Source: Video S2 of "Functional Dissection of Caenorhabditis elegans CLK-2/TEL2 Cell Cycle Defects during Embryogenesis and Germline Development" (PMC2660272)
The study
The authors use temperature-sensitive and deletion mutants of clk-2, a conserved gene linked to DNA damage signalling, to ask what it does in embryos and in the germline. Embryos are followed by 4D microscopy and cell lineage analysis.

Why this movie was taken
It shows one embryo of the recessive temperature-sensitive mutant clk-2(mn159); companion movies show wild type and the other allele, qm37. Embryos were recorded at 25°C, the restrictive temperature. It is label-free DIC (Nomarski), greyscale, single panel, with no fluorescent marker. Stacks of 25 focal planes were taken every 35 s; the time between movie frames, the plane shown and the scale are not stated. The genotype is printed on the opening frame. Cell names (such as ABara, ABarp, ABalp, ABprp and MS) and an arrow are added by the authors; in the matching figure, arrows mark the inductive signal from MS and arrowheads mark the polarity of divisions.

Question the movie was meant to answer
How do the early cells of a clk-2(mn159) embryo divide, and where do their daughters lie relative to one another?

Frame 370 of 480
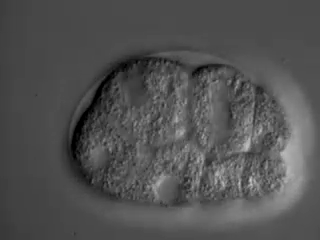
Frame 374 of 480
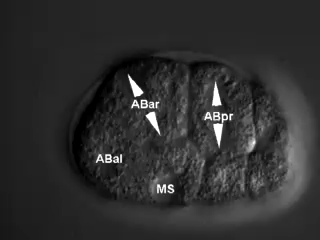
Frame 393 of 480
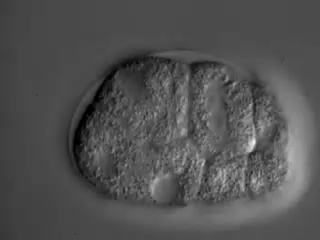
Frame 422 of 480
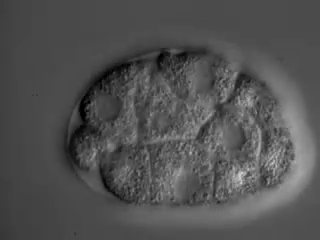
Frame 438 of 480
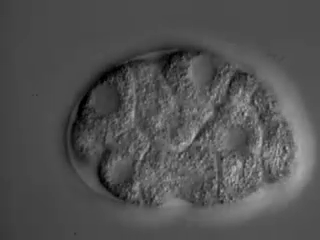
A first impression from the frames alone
A tilted ABar division leaves ABarp, not ABara, on MS. Seen: the authors' arrowheads at 374 put ABar's axis about 25° from ABpr's. By 416-422 a membrane separates an anterior-dorsal daughter from a cell lying directly on MS, and at 442 the authors name these ABara and ABarp and point the MS arrow at ABarp. Established: in wild type ABar divides roughly perpendicular to its AB cousins under Wnt control, and ABara receives MS's Notch signal. Inference: the mutant still has a competent AB cell at MS, but the wrong sister, so pharyngeal fate may be moved rather than lost. This is the movie's clearest departure and probably what the authors wanted to show; the link from CLK-2 to spindle orientation is unexplained.

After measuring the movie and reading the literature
Misplaced division puts wrong sister on signalling cell
In this clk-2 mutant worm embryo one early cell divides along the wrong axis, so the wrong one of its two daughters ends up against the signal-sending MS cell; the source paper reports exactly this as its own result.

At the eight-cell stage of a normal C. elegans embryo, ABar turns its spindle and divides across the direction used by its AB cousins. Its anterior daughter ABara comes to lie against MS, which sends it a Notch signal. The first reader saw that in this clk-2(mn159) embryo ABar divides at a shallow angle to ABpr and that ABarp, not ABara, sits on MS.

What could not be tested comes first. Each movie shows one plane, there is no fate reporter, and a matched wild-type contact could not be measured because that boundary is not sharp in the plane shown.

The pixels still support the observation in 2 of 2 mutant movies, and not in the 1 wild-type movie. Arrowhead centroids give an ABar-ABpr angle of 25° in mn159, 2° in qm37 and 73° in wild type. More telling is direction: the posterior end of ABar points about 56° and 53° ventrally in the two mutants but 38° dorsally in wild type. These axes rest on the authors' arrows, and daughter centres after cytokinesis give smaller tilts (12° and 37°). Unlabelled mn159 frames 419 to 435 show a membrane between ABarp and MS (z 4.7 to 10.2), about 30-48 px of a 231 px embryo, while ABara ends beside ABalp. No splice affects the interval.

The best explanation is failed rotation of the ABar spindle. That the wrong sister is then induced is inferred. The movie appears as a vertical mirror of its own figure panel, so left and right cannot be judged from it, but this does not alter which sister touches MS.

The source paper reports all of it, with this embryo in Figure 4: 2 of 7 mn159 and 6 of 12 qm37 embryos, a 102° change from wild type in affected qm37 embryos, ABarp on MS, and ABara and ABarp taking the fates of ABala and ABalp, data not shown. So the movie is a chosen example of a partly penetrant defect. The fate statement fits the reader's 'moved rather than lost', but without a readout it is only partly supported. The authors note the likeness to mom-2 and mom-5 mutants and leave the cause open. The same outcome is described for ced-10 and mom-5. Whether CLK-2 acts through Wnt or through delayed divisions is untested; ABar orientation in atl-1 is listed as not documented.

This is a correctly read observation and the movie's intended message. It adds nothing new.

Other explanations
1) Projection or focal plane: ABara could touch MS in another plane. For: one plane per movie, no sharp wild-type contact to compare. Against: two embryos of two alleles agree, wild type is opposite in sign, authors lineaged 25-plane stacks. 0.04.
2) Misnamed cells or reversed handedness. For: the mn159 movie (dorsal up) is by eye a vertical mirror of its Figure 4 panel (ventral up), while the qm37 panel needs only rotation. Against: mirroring does not change which sister is anterior or touches MS. True left and right cannot be read from the movie. 0.03.
3) As cause: secondary to delayed cell cycles or DNA damage. For: all divisions delayed, and the slower allele qm37 has higher penetrance (6/12 vs 2/7, small numbers). Against: the authors speculate it is unlinked to delay, but report no test; ABar orientation in atl-1 is 'n.d.'. Open, about 0.4.
4) As cause: general loss of Wnt polarity. For: mom-5 and ced-10 give the same ABar picture. Against a complete loss: the text calls the first three cycles' asymmetric divisions normal, and in this movie EMS divides along the long axis.

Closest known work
PMC2660272 (source, opened): identical finding, same embryo. Nearest other paper, PMC2814829 (opened): in ced-10/Rac and mom-5/Frizzled mutants ABar cleaves parallel to ABpr, ABarp instead of ABara contacts MS, and MS induces the left ABalp fate in ABarp; no failure in 376 wild-type embryos. Same cell-level outcome; different genes, and EMS rotation is also affected there. PMC4624771 (opened, one passage): lat-1 alters ABal's daughters' contact with MS; related logic, different cell. PMC7808604 (not opened, abstract opening only): later CLK-2 paper on mRNA decay. What is left as new: nothing.

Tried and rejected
The ABar-ABpr angle alone: separates wild type (73°) from mutants (25°, 2°) but hides the sign reversal. Daughter-centre angles after cytokinesis (12° mn159, 37° qm37): hand-picked, and cells rearrange, so not used as spindle angles; they are weaker than the arrowhead values. Measuring the wild-type ABara-MS contact as a matched control: attempted, failed, no sharp boundary in that plane. Using distances in the wild-type 3D-model picture: inconclusive, projection only. Deciding whether movie or figure is the mirror image: not settled; no image registration was run.

